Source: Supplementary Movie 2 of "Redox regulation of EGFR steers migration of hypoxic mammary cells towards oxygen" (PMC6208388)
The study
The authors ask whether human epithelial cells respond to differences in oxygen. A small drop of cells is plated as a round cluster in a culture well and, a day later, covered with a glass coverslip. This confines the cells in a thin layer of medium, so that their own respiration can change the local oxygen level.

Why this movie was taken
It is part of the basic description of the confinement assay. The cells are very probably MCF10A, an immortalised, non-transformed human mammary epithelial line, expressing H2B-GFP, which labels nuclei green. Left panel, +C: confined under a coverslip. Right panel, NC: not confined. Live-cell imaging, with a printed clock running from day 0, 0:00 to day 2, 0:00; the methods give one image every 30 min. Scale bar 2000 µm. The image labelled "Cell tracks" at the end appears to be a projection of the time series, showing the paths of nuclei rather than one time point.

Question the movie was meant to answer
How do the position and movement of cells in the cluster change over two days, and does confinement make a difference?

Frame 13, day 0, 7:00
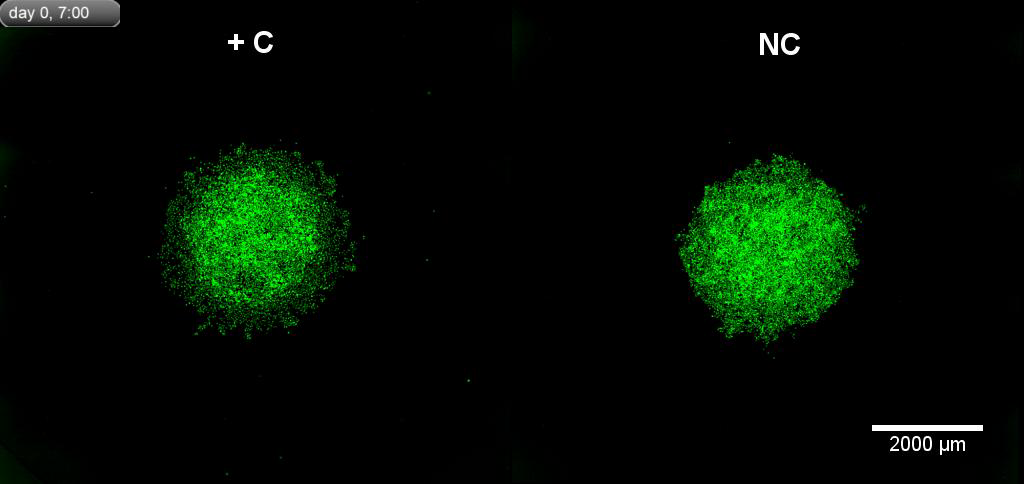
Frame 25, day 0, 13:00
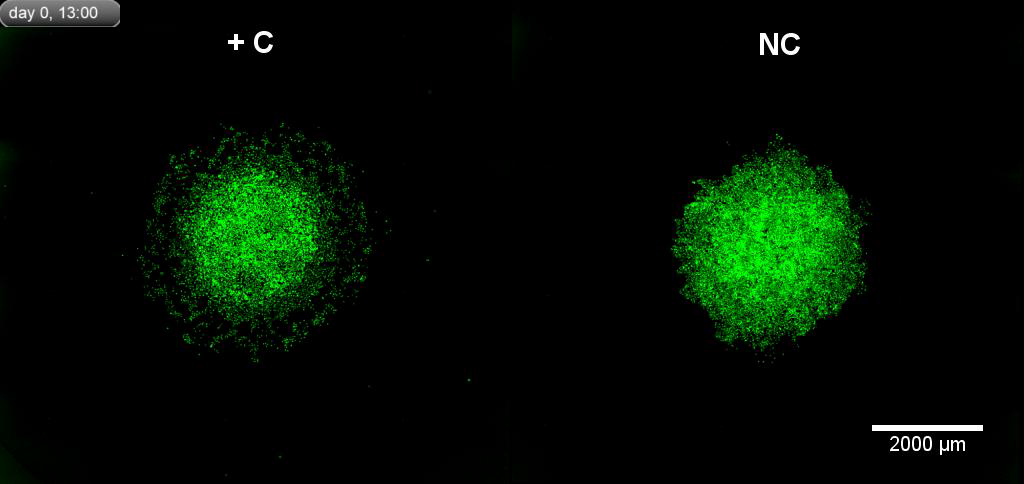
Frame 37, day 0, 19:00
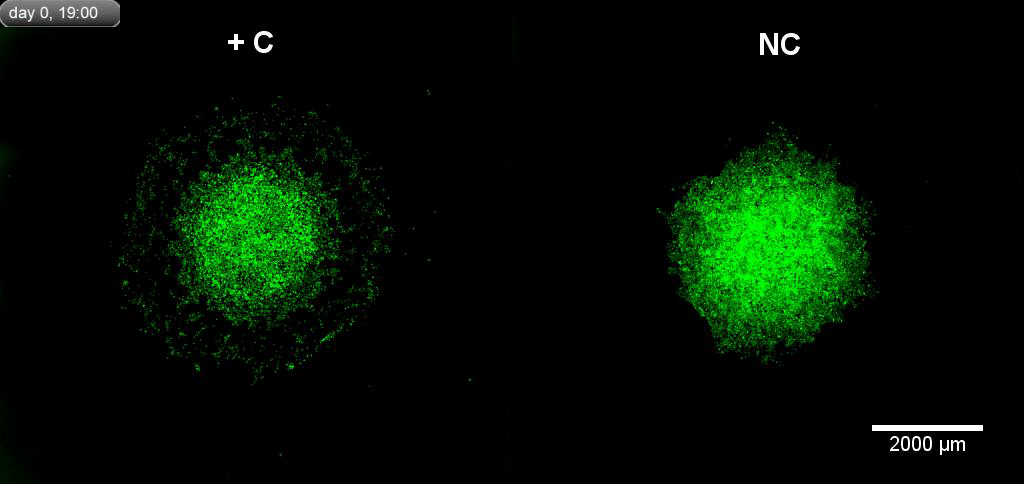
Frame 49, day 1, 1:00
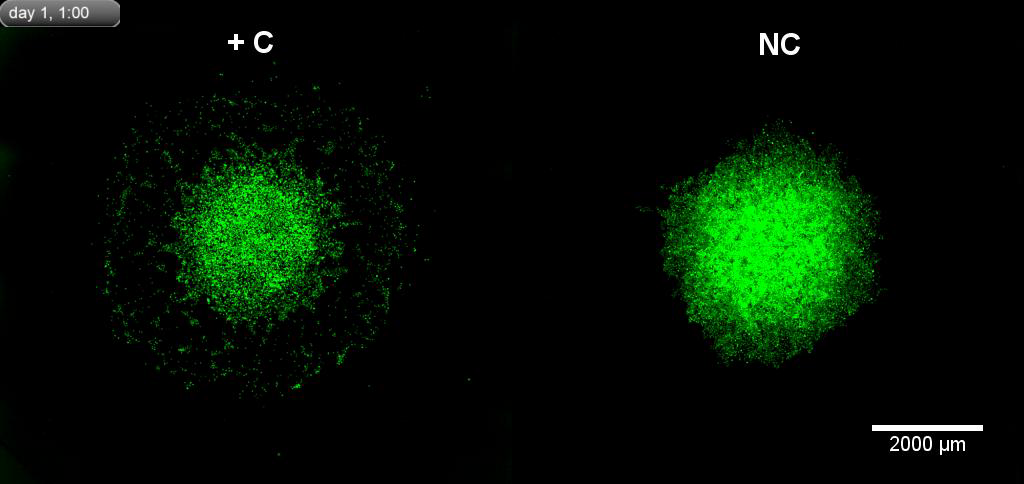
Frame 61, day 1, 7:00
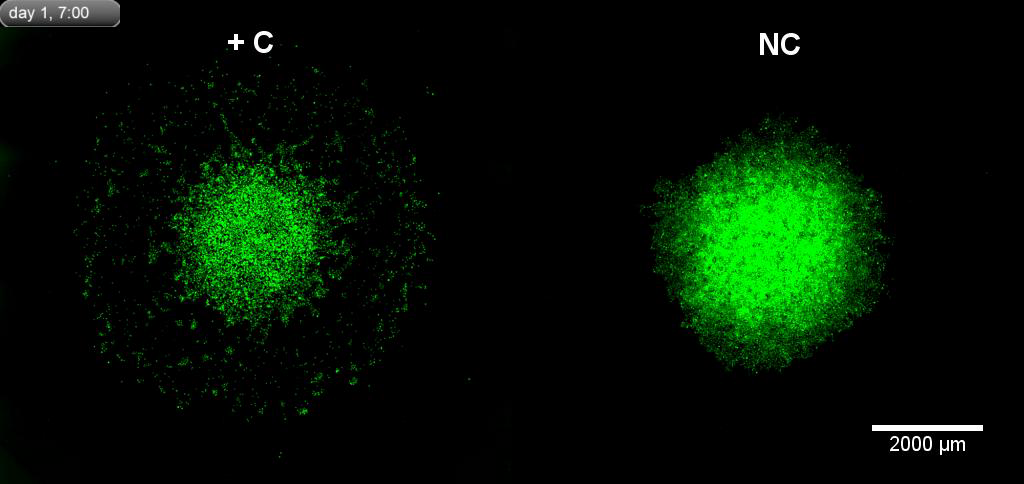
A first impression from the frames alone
The dispersing front keeps nearly constant speed while its ring thins and blurs. Seen: after a slower start, the confined front advances by similar steps (about 60-65 µm/h in the notes) from about day 0, 13:00 to the end. Over the same period the ring stretches, loses cells to the belt behind it and dissolves into scattered clumps. Known: undirected spreading slows with time, and a gradient made by local consumption should weaken as consumers thin out. Inference: speed does not depend on local density over this range. The cue may be set by the whole colony and the distant supply, cells may sense relative rather than absolute differences, or speed may be saturated and only direction guided. The roughly circular front also argues against single leader cells setting the pace.

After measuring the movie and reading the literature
Oxygen-seeking cells keep pace as they thin out
In one covered colony of breast cells, the leading edge crawled outward at an almost steady speed for a day and a half while its cells became about four times sparser, which fits cells that move at their own pace and use oxygen mainly for direction, although oxygen was not measured at those times.

The tests that the cause needs (oxygen imaging at 13-48 h, different cell numbers, core removal) cannot be run on these files. What follows is one tracked colony.

When a drop of mammary cells is sealed under glass, rim cells crawl outward. The first reader noticed that this front hardly slows although its cells become sparse. The pixels agree. After a slow start, the front moves at 58-69 µm/h in every window from 13 to 48 h; a straight line fits with R2 0.9987, and 36 sectors give 61 then 65 µm/h in the two halves. The uncovered edge is also steady, but slower at 14-30 µm/h, so steadiness alone is not special to confinement.

The ring thins from 104 to 24 detected nuclei per mm2. Detections in the band fall from 656 to 391 by 25 h, a real loss as the reader said, and then stay at 331-385, so later thinning is mostly a longer circle. Strong thinning is not general: in Movie 3 and Fig. 1h the ring holds or rises.

The reader's refuting test was that individuals slow while outliers or followers hold the front. In 1,309 tracks, mean outward speed in the front zone goes 45, 50, 56, 56, 60, 52 µm/h; only 5 of 193 front cells came from behind. The linker was checked on simulated cells. One result goes against: cells followed for 20 h slow by 11-15 µm/h (n=23-43), so loss of slow cells from the front contributes.

Local density gives a mixed answer. Sectors with more front cells are not faster in 4 of 5 windows but are at 13 h (rho +0.57); individual crowded cells are slower in 3 of 6 windows. The safe statement is that the front does not slow as it thins.

The likely reading is that oxygen mainly gives direction and cells move at their own pace. In the source paper an always-active EGF receptor costs direction but not speed, and a follow-up finds distance follows intrinsic speed. Whether ring, core or distant supply makes the gradient is untested; oxygen was filmed for one hour.

Fig. 1h already shows roughly equal daily advances. Constant-speed oxygen-seeking rings are known in Dictyostelium, with constant density. What is left as new is a mammary front that keeps its pace while diluting. A straight front recurs in 4 of 6 confined fields, 2 of 3 for MCF10A; Movie 3 and HMECt are irregular, and the IS1 control edge reaches 37-44 µm/h.

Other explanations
1. Constant speed only from outliers or replacement by followers: 10%. Against: whole front distribution keeps pace, 5 of 193 from behind. For: 20 h tracks slow by 11-15 µm/h, and 71 of 259 front starters fell out of the front, so sorting of slow cells helps.
2. Gradient made by core and distant supply, not by the ring: 35%, compatible with the main explanation. For: core stays dense, front does not slow as the ring thins. Against: cells behind the front steer poorly. No oxygen data at these times.
3. Division at the front needed, as modelled for Dictyostelium: 15%. For: band number nearly flat after 25 h. Against: mitomycin neither prevented nor increased directed migration (paper text).
4. Steady edge of any spreading population, not aerotaxis-specific: 15%. For: NC edge is steady, IS1 edge reaches 37-44 µm/h. Against: +C is over twice as fast as NC, with a ratio of 0.66-0.74 against 0.26-0.44 for NC.
5. Relative versus absolute sensing, or saturated speed: not testable here.
6. Drift, repeated frames, clock error: <3%.

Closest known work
Nearest: PMC8378850 (passages opened): covered-spot assay in Dictyostelium; ring moves outward at constant speed (1.2 µm/min) and constant density, follows a fixed oxygen level. Same: constant-speed oxygen-seeking ring. Differs: amoebae; density held, linked by the authors to division.
PMC9667613 (passages opened): same mammary assay; MCF10A distribution at 24 and 48 h; gradient translated outward; distance follows intrinsic speed. Differs: no front-speed time course or density test in the passages read.
PMC6208388 (source, opened).
PMC4794234 (abstract only): directed leading group, undirected cells behind, gradient moves with leaders.
PMC7066204, PMC4196730, PMC5665449, PMC8650612 (openings only, not opened).
Left as new: in 1 MCF10A colony the front keeps speed while its density falls about fourfold.

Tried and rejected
Outliers as sole cause: against, by speed distributions. Replacement by followers: against, 5 of 193. Linking bias: within about 8% in simulation, though the simulation is my own simple model. Regression to the mean as sole cause of slowing in long tracks: rejected, since selecting at start, middle or end all give slowing. Automatic edges that locked on debris or labels (Movie 3 +C and Movie 4) discarded; corridor ridge fits used instead, biased toward straightness. In a check MCF12A was scaled wrongly; a check uses the measured bar. Brightfield texture is only a proxy for density. Whether the round front excludes leader cells was not tested; sector speeds vary (SD 12-14 µm/h).

